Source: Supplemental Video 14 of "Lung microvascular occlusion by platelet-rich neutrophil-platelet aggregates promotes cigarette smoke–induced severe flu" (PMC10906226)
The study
The authors expose male C57BL/6J mice to cigarette smoke or room air for 4 weeks, give a mild intranasal dose of influenza A virus (A/PR/8/34 H1N1), and image the intact lung in live, anaesthetised, ventilated mice by multiphoton intravital microscopy.

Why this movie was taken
It shows the smoke-plus-flu condition, 4 days after infection; a companion movie shows room air plus flu. It is a single panel. Purple (pseudocolour) is FITC-dextran injected into the blood to show the microcirculation; red is neutrophils (anti-Ly6G); green (pseudocolour) is platelets (anti-CD49b). Erythrocytes are unlabelled and appear as dark cells within the dye. The images are 2D time series; the printed clock runs from 0.00 to 1.60 sec, with about 16 distinct frames, so roughly 0.1 s apart. The scale bar has no printed length; the matching figure uses 50 µm for full views and 20 µm for magnified ones, and which applies here is not certain.

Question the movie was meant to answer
Where is the vascular dye, in microvessels, alveolar air spaces or both, and is there blood flow in the microvessels?

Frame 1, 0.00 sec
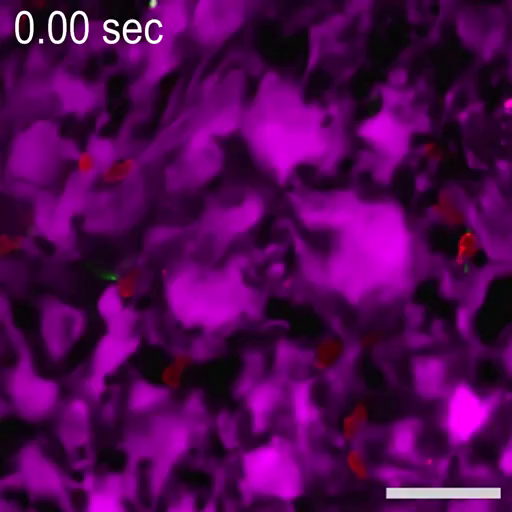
This is the gas-exchange surface of a living mouse lung, where alveoli are separated by thin septa packed with capillaries. Endothelium and epithelium normally keep plasma macromolecules in the blood, so injected FITC-dextran should outline a capillary mesh around dark air spaces, with erythrocytes passing as fast dark shadows. The experiment asks whether smoke plus influenza breaks that barrier, and whether blood still flows.

At day 4 the barrier already appears to have failed. Dextran fills broad, rounded to angular compartments more brightly than the tissue between them, nearly the reverse of the normal pattern. If the neutrophils are about 10 µm across, the bar is probably 50 µm and the largest pool is about 45 by 40 µm, near the roughly 50 µm width implied by a mean alveolar volume of about 64,000 µm³ in young C57BL/6 mice (PMC6904284). The pools are therefore probably air spaces flooded with plasma-derived fluid, although wide vessels cannot be excluded from one still. The dark patches could be residual air, unlabelled cells or unperfused vessels.

About a dozen Ly6G-positive neutrophils lie scattered, mostly in the dimmer tissue between pools. CD49b signal is sparse; one elongated platelet signal abuts a neutrophil, hinting at contact, but no large aggregate is visible. A dimmer band of parallel streaks runs beside the upper pools and looks like a small vessel, in which moving erythrocytes could be drawn out into streaks. Flow would show as a streak pattern that is new in each image, or as erythrocyte shadows that move.

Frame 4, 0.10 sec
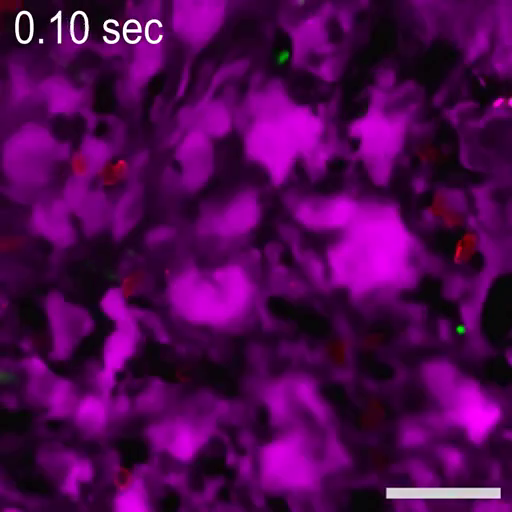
The ventilated lung is moving through the optical plane, so most of this change is probably tissue motion rather than cell migration. In the lower tissue, dextran compartments change shape while several neutrophils fade together, far too fast for crawling. Elsewhere most neutrophils shift by only a few micrometres, as expected for cells held in the septa or narrow capillaries.

The largest dextran pools persist, still bright and smooth. Blood in a wide vessel should carry many dark erythrocytes, and their scarcity here favours plasma-derived fluid in air spaces, though an edge that shifts or indents could simply be a new slice through the same pool.

CD49b signals change more than their surroundings: the elongated one beside a neutrophil nearly disappears while that neutrophil stays, weakening the earlier hint of stable contact, and two compact ones appear elsewhere. Platelets carried in residual flow could explain this, but so could focus changes. The streaks in the band beside the upper pools are redrawn, although two neutrophils next to it shift only a few micrometres. Blood moving along a small vessel would do this, but with the depth also changing one step cannot prove it. No erythrocyte shadow can be tracked.

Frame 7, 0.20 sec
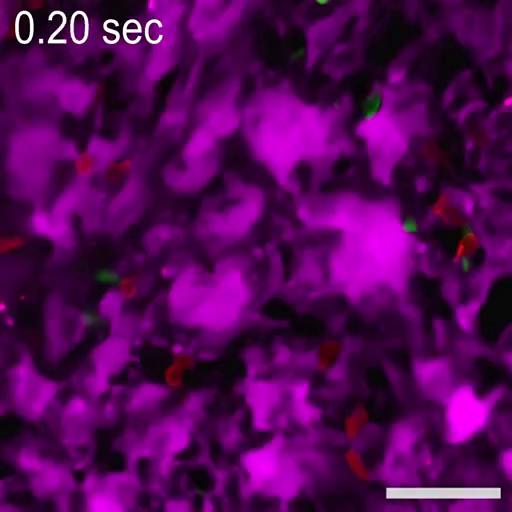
The flooded compartments hold while the cells around them come and go, which fits fluid standing in air spaces rather than blood streaming through wide vessels. The largest dextran pools keep their places and smooth interiors for a third time point, with no dark erythrocytes crossing them, though their edges still shift as the lung moves.

In the lower tissue, several faded neutrophils are clear again, supporting the view that they had left focus rather than crawled away. Two touching neutrophils lie in an elongated dextran-poor gap; this could be an unperfused vessel, but residual air or unlabelled tissue is also possible.

The CD49b signal beside the neutrophil at the tip of a curved dextran compartment is back at the site it held at 0.00 sec, so its near-loss at 0.10 sec was probably defocus. Of the two compact CD49b signals, the one near the right margin is gone, while a faint signal about 8 µm from the other may be its blurred remainder. New ones appear at pool margins and at both ends of a persistent neutrophil beside the right-hand pool. Some platelets may still travel in blood while others are held at neutrophils. The depth is close to that at 0.00 sec, yet the streaks in the band by the upper pools differ from both earlier images, so blood is probably moving in that vessel. No single erythrocyte can be followed.

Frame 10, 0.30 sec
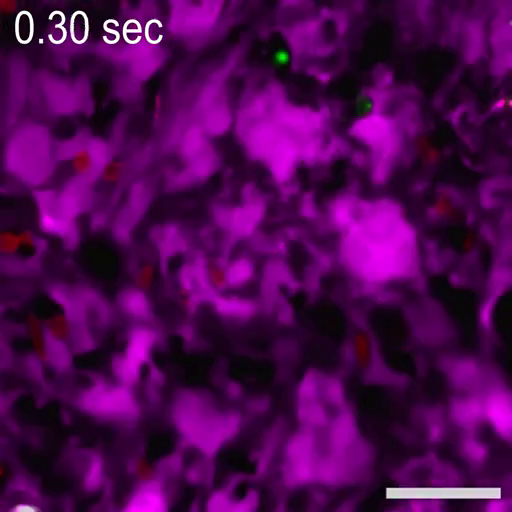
A ventilator-driven shift probably brings a different depth of lung into view, so this step reveals neighbouring tissue rather than new leakage. Across the middle and lower tissue, dextran pools, dark gaps and neutrophils all change together within about 0.1 s, far too fast for crawling or alveolar filling. The notched central pool gives way to a finer mosaic of dextran and dark spaces with neutrophils among them, perhaps septa at its edge. The earlier claim that the largest pools stay put therefore holds only for the upper ones, which remain bright without trackable erythrocytes crossing them.

The newly exposed tissue contains more rounded, dextran-free voids, some roughly 15–20 µm wide. These are larger than single erythrocytes and may be residual air or unlabelled cells, suggesting patchy flooding.

The CD49b signals at both ends of one neutrophil vanish as that neutrophil dims, so binding is unproven. Two CD49b signals lie beside the upper pools. The brighter, about 4 µm wide, sits exactly where a compact one was at 0.10 sec, so that platelet or small clump is probably held. The streaks in the band nearby soften and change again, but with so large a change of depth this step says little about flow.

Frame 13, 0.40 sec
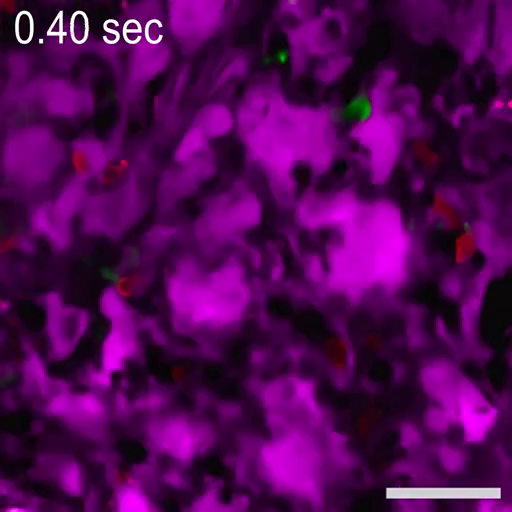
The lung probably swings back toward an earlier depth, because a broad, notched dextran pool again occupies the middle where there was a mosaic of septa and voids. This supports ventilator motion: fluid could not drain and refill an air space in about 0.2 s. The large upper pools stay bright, and one now joins a neighbouring lobe, as expected for one flooded space cut at a new level. New round gaps about 8–10 µm wide at a pool's lower edge could be unlabelled cells or air, not trackable erythrocytes.

Two CD49b signals near the upper pools hold their places within a few micrometres, so they are probably arrested or in stagnant blood; flowing platelets would usually travel farther. One appears about 10 µm long, too large for a single platelet, suggesting a small aggregate or a CD49b-positive NK cell. Fainter CD49b signal touches the neutrophil at the curved compartment, now with a Ly6G-bright rim. It lies where CD49b was at 0.00 and 0.20 sec, so contact there is becoming more convincing. The depth resembles that at 0.10 sec, but the streaks in the band by the upper pools are again different, consistent with blood moving along that vessel. Flow in capillaries remains unproven.

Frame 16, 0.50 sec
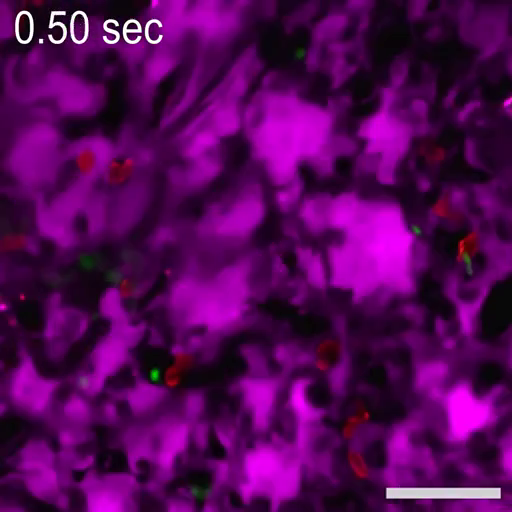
The lower tissue is probably moving through focus again, exposing a different slice of septum while the two largest upper pools stay flooded and bright. Several neutrophils sharpen together, and two lie curved or elongated end to end, as expected for cells squeezed into capillaries.

A dextran-free, elongated gap holds the paired or two-lobed neutrophil signal seen at 0.20 sec, now with a compact CD49b signal of about 3–5 µm close by. The gap and its neutrophils look the same as at 0.00 and 0.20 sec, when no CD49b was there, so this is probably a platelet or small clump that has just arrived. That favours a vessel poor in dyed plasma over trapped air, though a small focus change could also have revealed it.

The roughly 10 µm CD49b body beside the upper pools has disappeared, so my earlier suggestion that it was arrested is no longer secure: it may have left focus or moved. A thin CD49b strip touches the persistent neutrophil beside the right-hand pool, at the end that also carried signal at 0.20 sec, which hints at retention. The streaks in the band beside the upper pools are sharp and newly arranged while the neutrophils next to it stay put, the best sign so far that blood flows there.

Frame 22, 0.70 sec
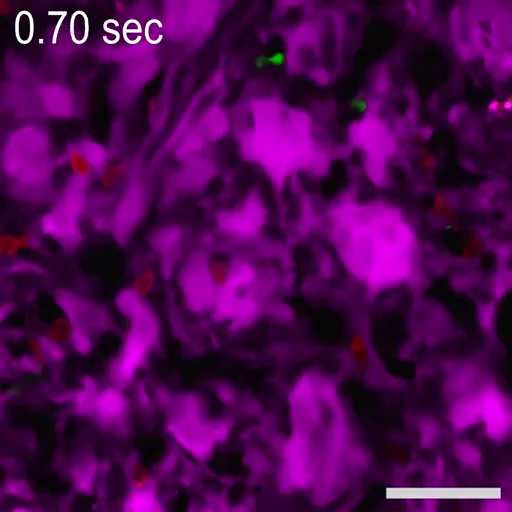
The ventilated lung probably sweeps to another depth late in this interval, since most change comes after 0.60 sec: pools, gaps and neutrophils in the lower tissue are replaced together. The large upper pools persist, still without trackable erythrocytes, which keeps flooded air space the better reading.

The quieter first part is more informative. By 0.60 sec the compact CD49b signal beside the paired neutrophils had vanished, while those cells and their dextran-poor gap stayed recognisable. The platelet was therefore probably not firmly bound there; it may have been carried off or dipped out of focus. Meanwhile the streaks beside the upper pools changed again at nearly constant depth, as in flowing blood. At the right-hand neutrophil, a small CD49b remnant lasted until that cell dimmed, so contact remains possible.

At 0.70 sec CD49b returns beside the upper right pool, where the 10 µm body had been at 0.40 sec, so its absence at 0.50 sec was probably defocus. The other site near the upper pools now shows a bright, two-lobed signal about 15 µm long, perhaps a small clump.

The new depth shows a neutrophil surrounded by dextran in the middle pool, perhaps one that has entered a flooded alveolus, though it could sit on a septum or in a vessel. A smooth, curved dextran-free space beneath the right-hand pool may be trapped air or an unperfused vessel.

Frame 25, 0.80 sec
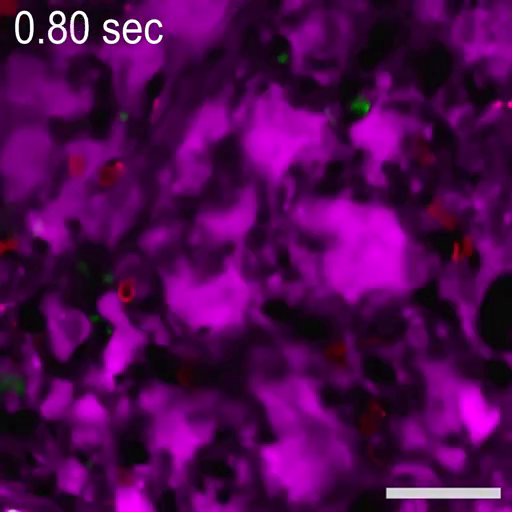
The lung probably moves to another depth again, because pools, gaps and cells in the middle and lower tissue shift or are replaced together within about 0.1 s. One neutrophil and the curved dextran compartment it abuts move the same way by roughly 7 µm, so the tissue carries the cell. Its Ly6G now forms a ring around a dark centre, as expected for a surface marker sliced through mid-cell.

Several CD49b signals of about 2–4 µm appear in the dextran-poor gaps beside this neutrophil and compartment. They could be platelets gathering in a poorly perfused vessel, but they may simply have come into focus. The CD49b body beside the upper right pool stays within a few micrometres while growing brighter, so it is probably held there, as arrested platelets or a larger CD49b-positive cell.

The middle pool no longer shows its enclosed neutrophil, but the depth has changed, so this neither supports nor weakens alveolar entry. A smooth, round void about 30 µm across lies at the right-hand margin, probably residual air. The streaks beside the upper pools blur and rearrange, compatible with continued flow in that vessel, though here the depth changes too. No single erythrocyte can be followed.

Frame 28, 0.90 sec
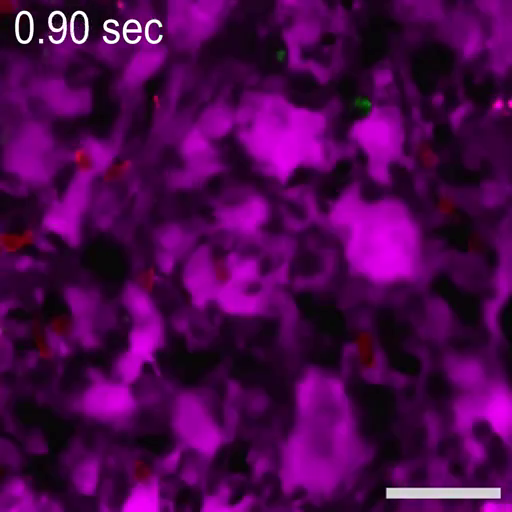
The lung moves sideways as well as through focus in this step, carrying cells and air spaces together. The neutrophil beside the curved dextran compartment and the compartment itself both shift about 10 µm in the same direction, and the right-hand pool and a neutrophil below it follow, while the upper pools move only a few micrometres. This graded displacement probably reflects ventilation stretching or shearing the tissue, although line-by-line scanning could add to it.

That neutrophil stays against the compartment's tip, so it is probably held in the wall there; its Ly6G ring is now a filled patch, as when the slice passes nearer the cell surface. The CD49b cluster nearby is nearly gone, but since the slice through the neutrophil has changed, the platelets may simply be out of focus. The CD49b body by the upper right pool barely moves, supporting retention.

A neutrophil again lies within the middle pool, in the same spot as at 0.70 sec and at a similar depth. This is probably the same stationary cell, in a flooded alveolus or on a septum. Small round dark gaps in dextran toward the lower right could be erythrocytes, but none can be tracked, so capillary flow remains unproven.

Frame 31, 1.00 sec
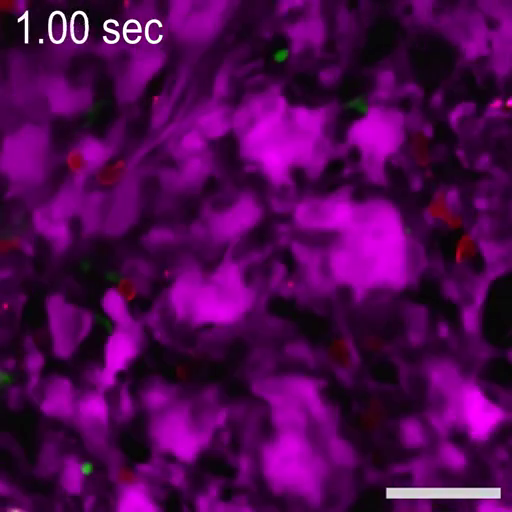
The ventilated lung probably swings back toward an earlier depth, and what returns argues for trapped cells rather than flowing ones. The neutrophil at the curved dextran compartment moves about 10 µm with it and again shows a Ly6G ring around a dark centre, as at 0.80 sec. Small CD49b signals reappear in the dextran-poor gaps beside them, one almost touching the neutrophil. Their loss at 0.90 sec was therefore probably defocus; platelets in brisk flow would be unlikely to return to the same place, though new ones could have arrived.

Near the upper pools, one CD49b signal brightens without moving and another dims in place, consistent with retention. By contrast, a bright, compact CD49b signal about 4–5 µm wide appears in the lower tissue, where similar depths at 0.40 and 0.80 sec showed almost none. It may be a platelet or small clump newly carried in.

The middle pool is smooth and lacks its neutrophil at this depth, which does not test alveolar entry. The large void at the right margin is also back, probably residual air. Thin parallel streaks cross the band beside the upper pools in yet another pattern, although the depth matches 0.80 sec closely. Adjacent pools and neutrophils do not reshuffle in this way, so the band is probably a small vessel with moving blood.

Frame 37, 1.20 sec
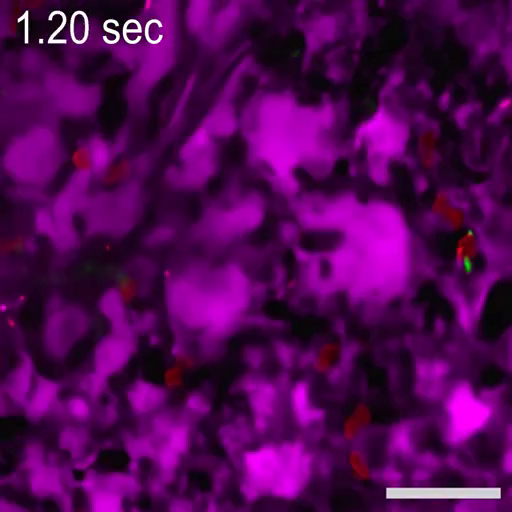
Platelets and neutrophils probably share the same poorly perfused spaces, and recurring contacts now support binding more strongly. At 1.10 sec CD49b lengthens into a thin strand, roughly 25 µm long, running up to the neutrophil at the curved compartment and on past it along the compartment's edge. Such a shape could be platelets strung along a vessel wall or a stretched cell edge. By 1.20 sec the strand and the neutrophil blur together without moving apart, so they probably left focus as a unit.

Beside the right-hand pool, CD49b signals appear at both ends of a persistent neutrophil, as at 0.20 sec. That neutrophil has stayed within a few micrometres, so it is probably the same cell with lasting attachment.

The CD49b body by the upper right pool swells in place to about 9 µm, then fades, as when a held body crosses the focal plane. The compact CD49b signal in the lower tissue is gone by 1.10 sec although the depth barely changed, as expected of a passing platelet.

At 1.20 sec lower pools give way to a finer mosaic as the depth shifts again. Sharp gaps of about 20 and 8 µm indent the right-hand pool where fainter ones lay at 0.60 sec, so they are probably fixed structures such as septum or cells. The streaks beside the upper pools change at both steps, consistent with flow in that vessel, while no capillary erythrocyte is trackable.

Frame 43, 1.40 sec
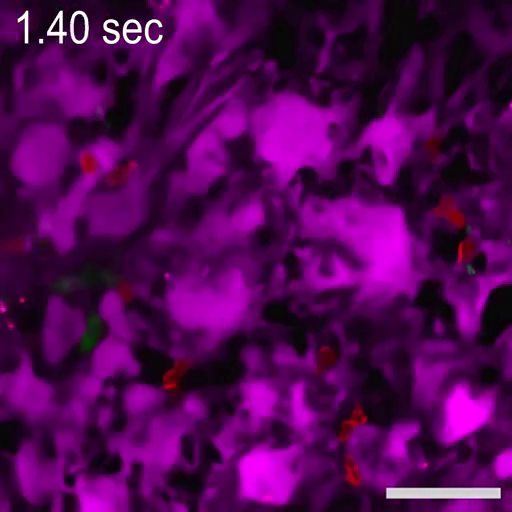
Platelets are probably held beside neutrophils, since CD49b signals disappear and then return to the same sites. At 1.30 sec the right-hand neutrophil loses both end signals while staying visible; by 1.40 sec faint ones are back at both ends, which fits attached platelets dipping out of focus. The lower right neutrophil pair likewise fades and returns in place, as expected of arrested cells. CD49b by the upper right pool reappears at 1.30 sec as a sharp signal only about 4 µm long, then is lost again by 1.40 sec.

Dim CD49b now fills the dextran-poor band leading to the neutrophil at the curved compartment, with a separate elongated body below, about 17 by 6 µm, where smaller signals lay at 0.80 and 1.00 sec. Platelets may be packed in an unperfused vessel, but the body could be an NK cell.

The gaps in the right-hand pool become a curved, branching band, so they were perhaps slices of a septum. A roughly 5 µm dark spot moves with the upper pool's edge. It could be an erythrocyte, but it shows no independent movement. The parallel streaks blur at 1.30 sec and are sharp and newly placed at 1.40 sec while the neutrophils beside them hold still. Blood is therefore probably flowing in that small vessel, even though no single cell can be followed and capillary flow stays unproven.

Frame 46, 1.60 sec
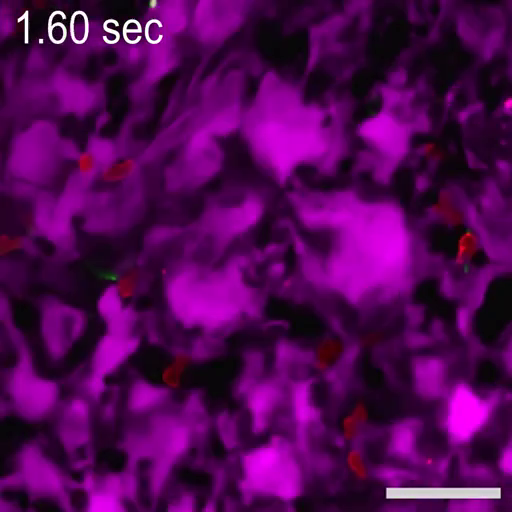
The lung shows nothing new in this step: the image at 1.60 sec is the one from 0.00 sec played again, identical down to its faint details, because the sequence has returned to its start. The CD49b strand at the curved-compartment neutrophil, the small signal at the lower end of the right-hand neutrophil and the dark gap holding a neutrophil are therefore the same observations as at 0.00 sec. They are not further evidence that platelets stay attached, nor that any vessel has become blocked.

What can be said about the tissue ends at 1.40 sec. Over the 15 separate images, dextran probably floods air spaces throughout, neutrophils stay with the tissue that carries them, and CD49b returns repeatedly to sites beside two neutrophils. The streaked vessel beside the upper pools was redrawn from image to image, which fits moving blood, while capillary flow could not be followed. The return of the first streak pattern here is the repeat itself, not blood coming to rest.

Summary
Capillary endothelium and alveolar epithelium normally keep plasma macromolecules in the blood. Here FITC-dextran is already in broad pools, up to about 45 µm if the bar is 50 µm, from 0.00 sec, so the barrier had probably failed before imaging; no leak is seen starting. The large upper pools persist throughout, while deeper pools, septa and cells swap together (0.30, 0.70, 0.90 sec) and return (0.40, 0.80, 1.00 sec), as expected when ventilation sweeps fixed tissue through focus. Neutrophils move with their surroundings and show no independent travel, so most are probably retained. CD49b signals at two sites near the upper pools recur within about 8 µm, in 9 and 11 of 15 images, suggesting retained platelets or larger CD49b-positive cells. A few compact ones appear in a single image only (0.10, 0.50, 1.00 sec), although similar depths are revisited, so some platelets probably still move.

The movie holds 15 distinct images, 0.00 to 1.40 sec; the image at 1.60 sec is the first one repeated, and the sequence then replays. The clock implies 0.1 s per image, but the preceding video, which appears to be the companion, was sampled about every 0.54 s, so the true interval may be longer.

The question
The dye is probably in both places. The broad, smooth pools almost lack dark erythrocyte-sized spots, while the dimmer tissue between them holds about 50 times more per area. This fits plasma-derived fluid in alveolar air spaces beside septal vessels that still contain dye and erythrocytes. Pool identity rests on shape, without a wall marker, and wide vessels are not strictly excluded. What appears to be the companion (room air plus flu) keeps large dark air spaces with only a few bright patches, so flooding looks more extensive here, from one movie of each.

Flow is probably present in at least one small vessel. A streaked band beside the upper pools, about 15–25 µm wide, is redrawn in every image, even at matched depth (0.50, 1.20 and 1.40 sec; 0.80 and 1.00 sec), while adjacent neutrophils and pools persist. Moving erythrocytes drawn out by the scan would do this; slight refocusing of aligned tissue is the main alternative. Speed and direction cannot be read. In capillaries no erythrocyte could be followed, so perfusion there may be slow, absent or simply untrackable. The dye-free gap holding paired neutrophils is a candidate blocked vessel, not a proven one.

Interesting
1. A vessel with probable flow runs through tissue where many neutrophils are parked, suggesting patchy perfusion rather than general stasis. Moderate confidence. Test with ventilator-gated fast line scans and labelled erythrocytes.

2. Two neutrophils repeatedly carry CD49b: the right-hand one at its ends in 7 of the 12 images where it is clear (including 0.20, 0.50 and 1.20 sec), and the one at the curved dextran compartment in 9 of 15. Platelet–neutrophil binding could block a capillary. In other work, influenza causes platelet aggregation and neutrophil recruitment in mouse lung vessels, also seen with anti-CD49b (PMC8632260). Moderate confidence in lasting proximity, low in blockage, since CD49b also marks NK cells (PMC4260728). Test with CD41 or GPIbβ, an NK marker, an endothelial label and P-selectin blockade.

3. A neutrophil lies within the middle pool at 0.30, 0.70 and 0.90 sec, the three images at that depth, and is absent at other depths. This suggests one stationary cell, in a flooded alveolus or on a septum; low confidence in alveolar entry. Test with gated z-stacks, epithelial labelling and lavage.

4. Rounded dye-free spaces, including one about 30 µm wide at the right margin, lie near bright pools. Flooding may be patchy, with trapped air beside fluid; moderate-to-low confidence, since unperfused vessels also exclude dye. Test with an airway-delivered tracer and a wall label.

